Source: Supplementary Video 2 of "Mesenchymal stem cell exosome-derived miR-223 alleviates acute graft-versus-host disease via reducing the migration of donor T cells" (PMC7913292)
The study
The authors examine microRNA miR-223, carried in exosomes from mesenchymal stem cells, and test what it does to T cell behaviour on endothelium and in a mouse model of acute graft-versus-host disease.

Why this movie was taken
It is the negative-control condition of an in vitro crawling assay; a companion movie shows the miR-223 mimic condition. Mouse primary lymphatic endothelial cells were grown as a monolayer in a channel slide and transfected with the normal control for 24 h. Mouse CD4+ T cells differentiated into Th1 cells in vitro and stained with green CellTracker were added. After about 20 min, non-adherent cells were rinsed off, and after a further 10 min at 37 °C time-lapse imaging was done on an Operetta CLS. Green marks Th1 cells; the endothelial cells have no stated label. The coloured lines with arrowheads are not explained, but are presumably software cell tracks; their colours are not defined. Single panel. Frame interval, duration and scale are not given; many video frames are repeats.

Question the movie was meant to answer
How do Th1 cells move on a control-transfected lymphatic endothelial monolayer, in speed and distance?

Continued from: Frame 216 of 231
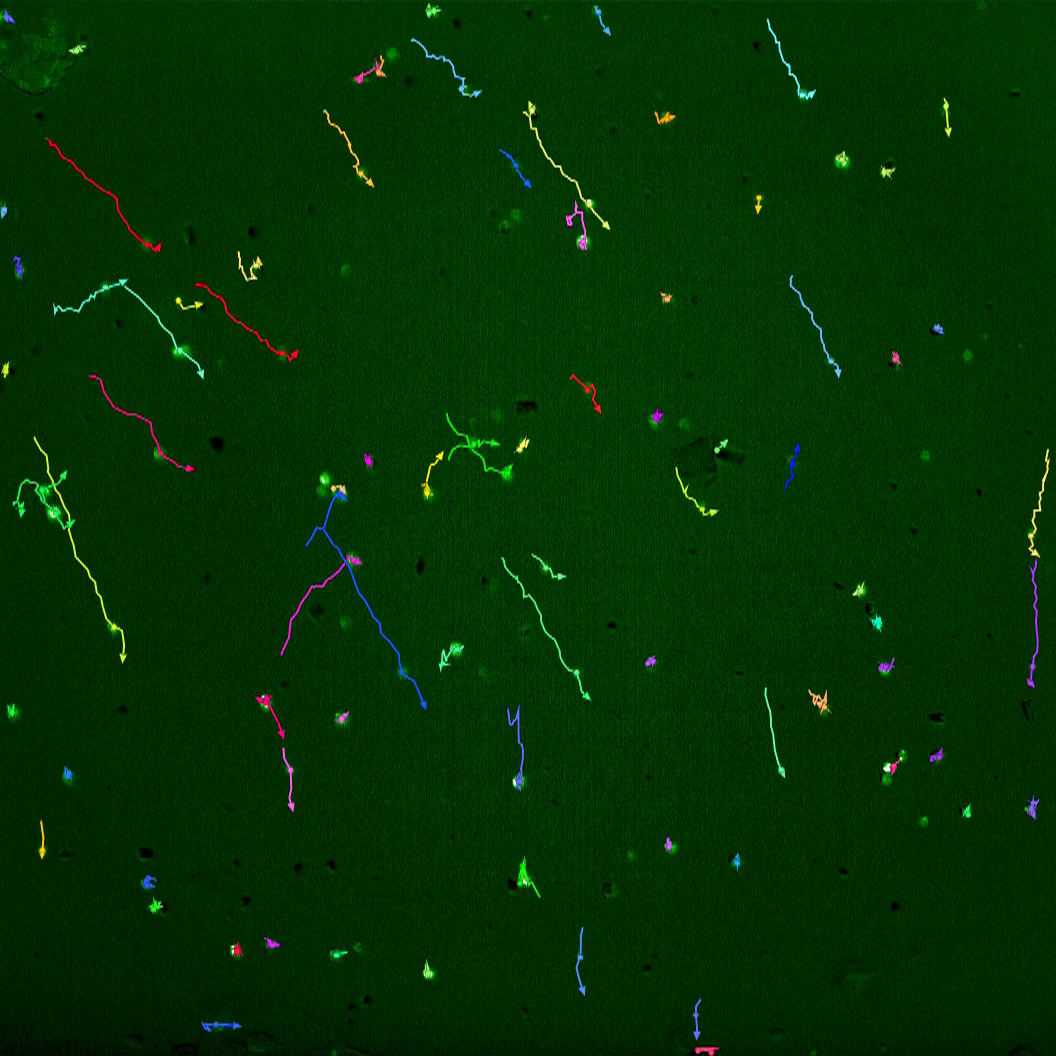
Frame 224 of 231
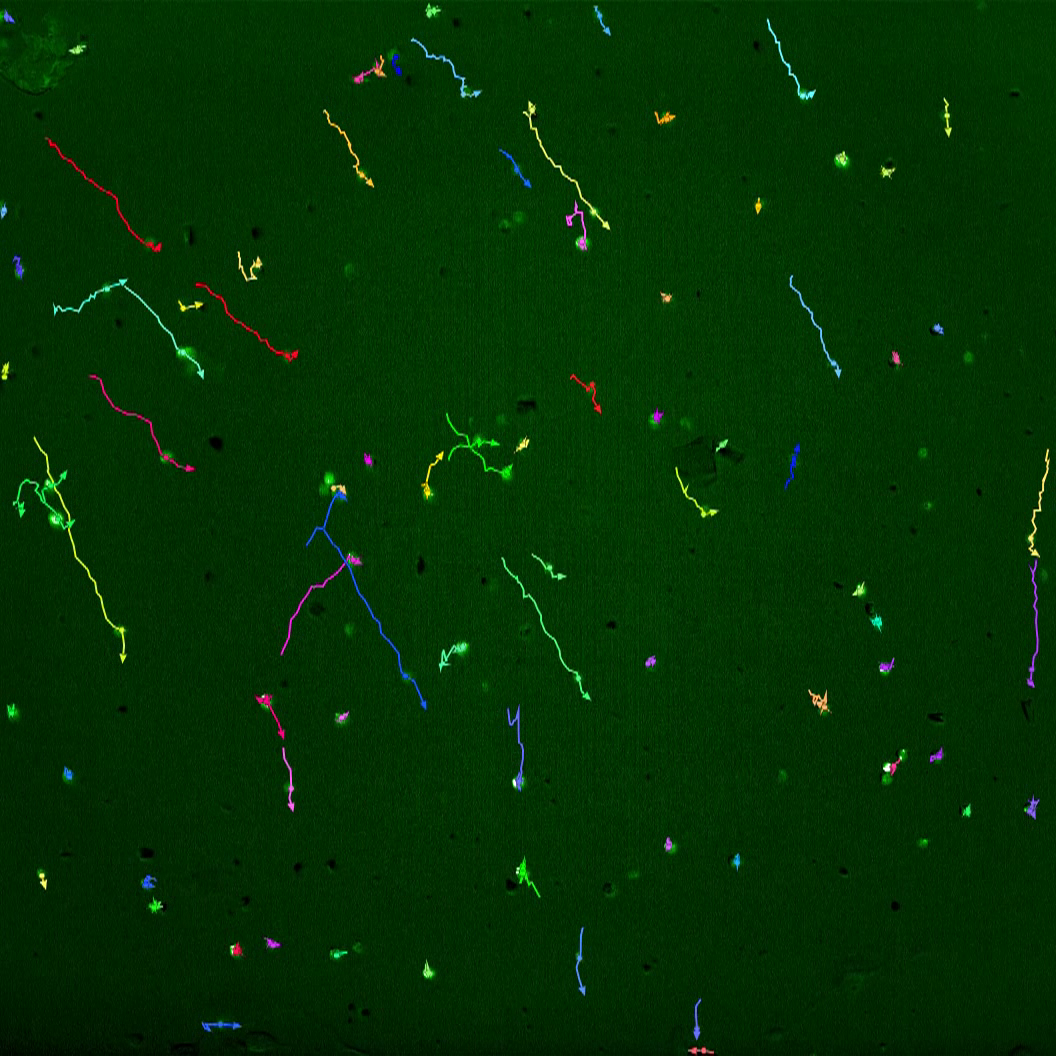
The Th1 cells keep their mixed behaviour to the end, with most crawlers gaining only about half to one diameter in this short interval while arrested neighbours hold position. At the left edge, the brighter cell of the recurrent pair continues along the common heading while its partner climbs away, widening their gap from about two to three diameters. This further favours independent crawling, probably with a separately polarised front in each cell.

Near the lower left, one cell slides about two diameters as its track is replaced by another, and a faint cell at lower right moves similarly in the common heading. Weak grip or residual flow remains the likeliest cause. Another faint cell at lower right barely moves when its track ends, so lost tracking again says nothing about detachment. This control therefore gives a spread of speeds and distances, with tracker breaks and possible flow both able to skew the averages.

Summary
Th1 cells crawl on lymphatic endothelium by gripping and releasing it, in other work through integrins bound to ICAM-1 and VCAM-1, with actin pushing the front and myosin retracting the rear. None of these molecules is imaged here. No time scale is given, so times are frame numbers; the file holds only 27 distinct time points, one new image about every eight frames. Of 59 objects that could be followed nearly throughout, about 25 stayed within a diameter and about 30 ranged over more than three. Over frames 1–224 several movers covered roughly 7 to 20 diameters in small steps, and nearly nine in ten movers shared a common heading. Faster, faint cells slid past, probably weakly bound or suspended in residual flow. Active crawling is best supported by cells crossing or opposing that heading: one left of centre climbed about ten diameters by frame 185, then stalled, and another nearby crossed about nine by frame 224. Neighbours parted by frame 89 and again by frame 224. Three defocused cells drifting in sharpened and slowed, around frames 56–72, 104–120 and 120–152, probably through new adhesions. The background substrate showed no obvious rearrangement, but unlabelled junctions cannot be judged.

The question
Partly. On control-transfected endothelium, Th1 cells show no single pace: some stay arrested, many gain about two to three diameters per 30-odd frames, and a few slide four to seven. Frames 1, 56, 120, 185 and 224 show the net distances; frames 89, 120 and 185 best show independent directions. Absolute speed cannot be given without a frame interval and scale. Broken or forked tracks, apparent tracking of a dark spot, and probable flow could all bias averages, and shared-heading movement may not be wholly active. The mimic movie also has a shared heading, straighter down the field and with more exceptions, so directional drift may belong to the assay rather than to miR-223. This movie is a usable qualitative baseline; a miR-223 effect needs both movies corrected for drift, and replicates.

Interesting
1. The common heading bends across the field, diagonal at upper left and centre and nearly straight down along the lower left and right, and left-hand movers are generally faster. The defocused cells arrive along the same heading, which favours slow flow, though a chemokine gradient is possible. Under strong flow, CD4+ T cells crawl upstream on ICAM-1 but downstream on VCAM-1 alone [PMC6527389], and resting skin lymphatics lack detectable ICAM-1 although cultured lymphatic endothelium has it [PMC10452152]; ligand balance may therefore matter. The pattern is fairly clear, its cause uncertain. Inert beads, stopped flow and blockade of each integrin or of chemokine receptors would separate these.

2. Arrest looks reversible. A cell at left barely moves until about frame 120, then crawls across the heading; another, below centre, runs four to five diameters between frames 56 and 120, then nearly stops; a third settles from the fluid by frame 72, holds around frames 96–113 and apparently lets go by 120. Integrin affinity or polarity may be switching, or flow may vary. I am moderately confident of the switches, not the mechanism. Image actin and active LFA-1, with integrin or myosin blockade.

3. The left-edge pair meets and parts repeatedly (frames 113–224). One cell was there from the start and the other entered from outside the field by frame 80, so division is excluded. Brief T cell adhesion or a shared path could explain the contacts; chance is possible. Confidence in the meetings is good, in their cause low. Two-dye mixing and comparison with randomised tracks would test it.

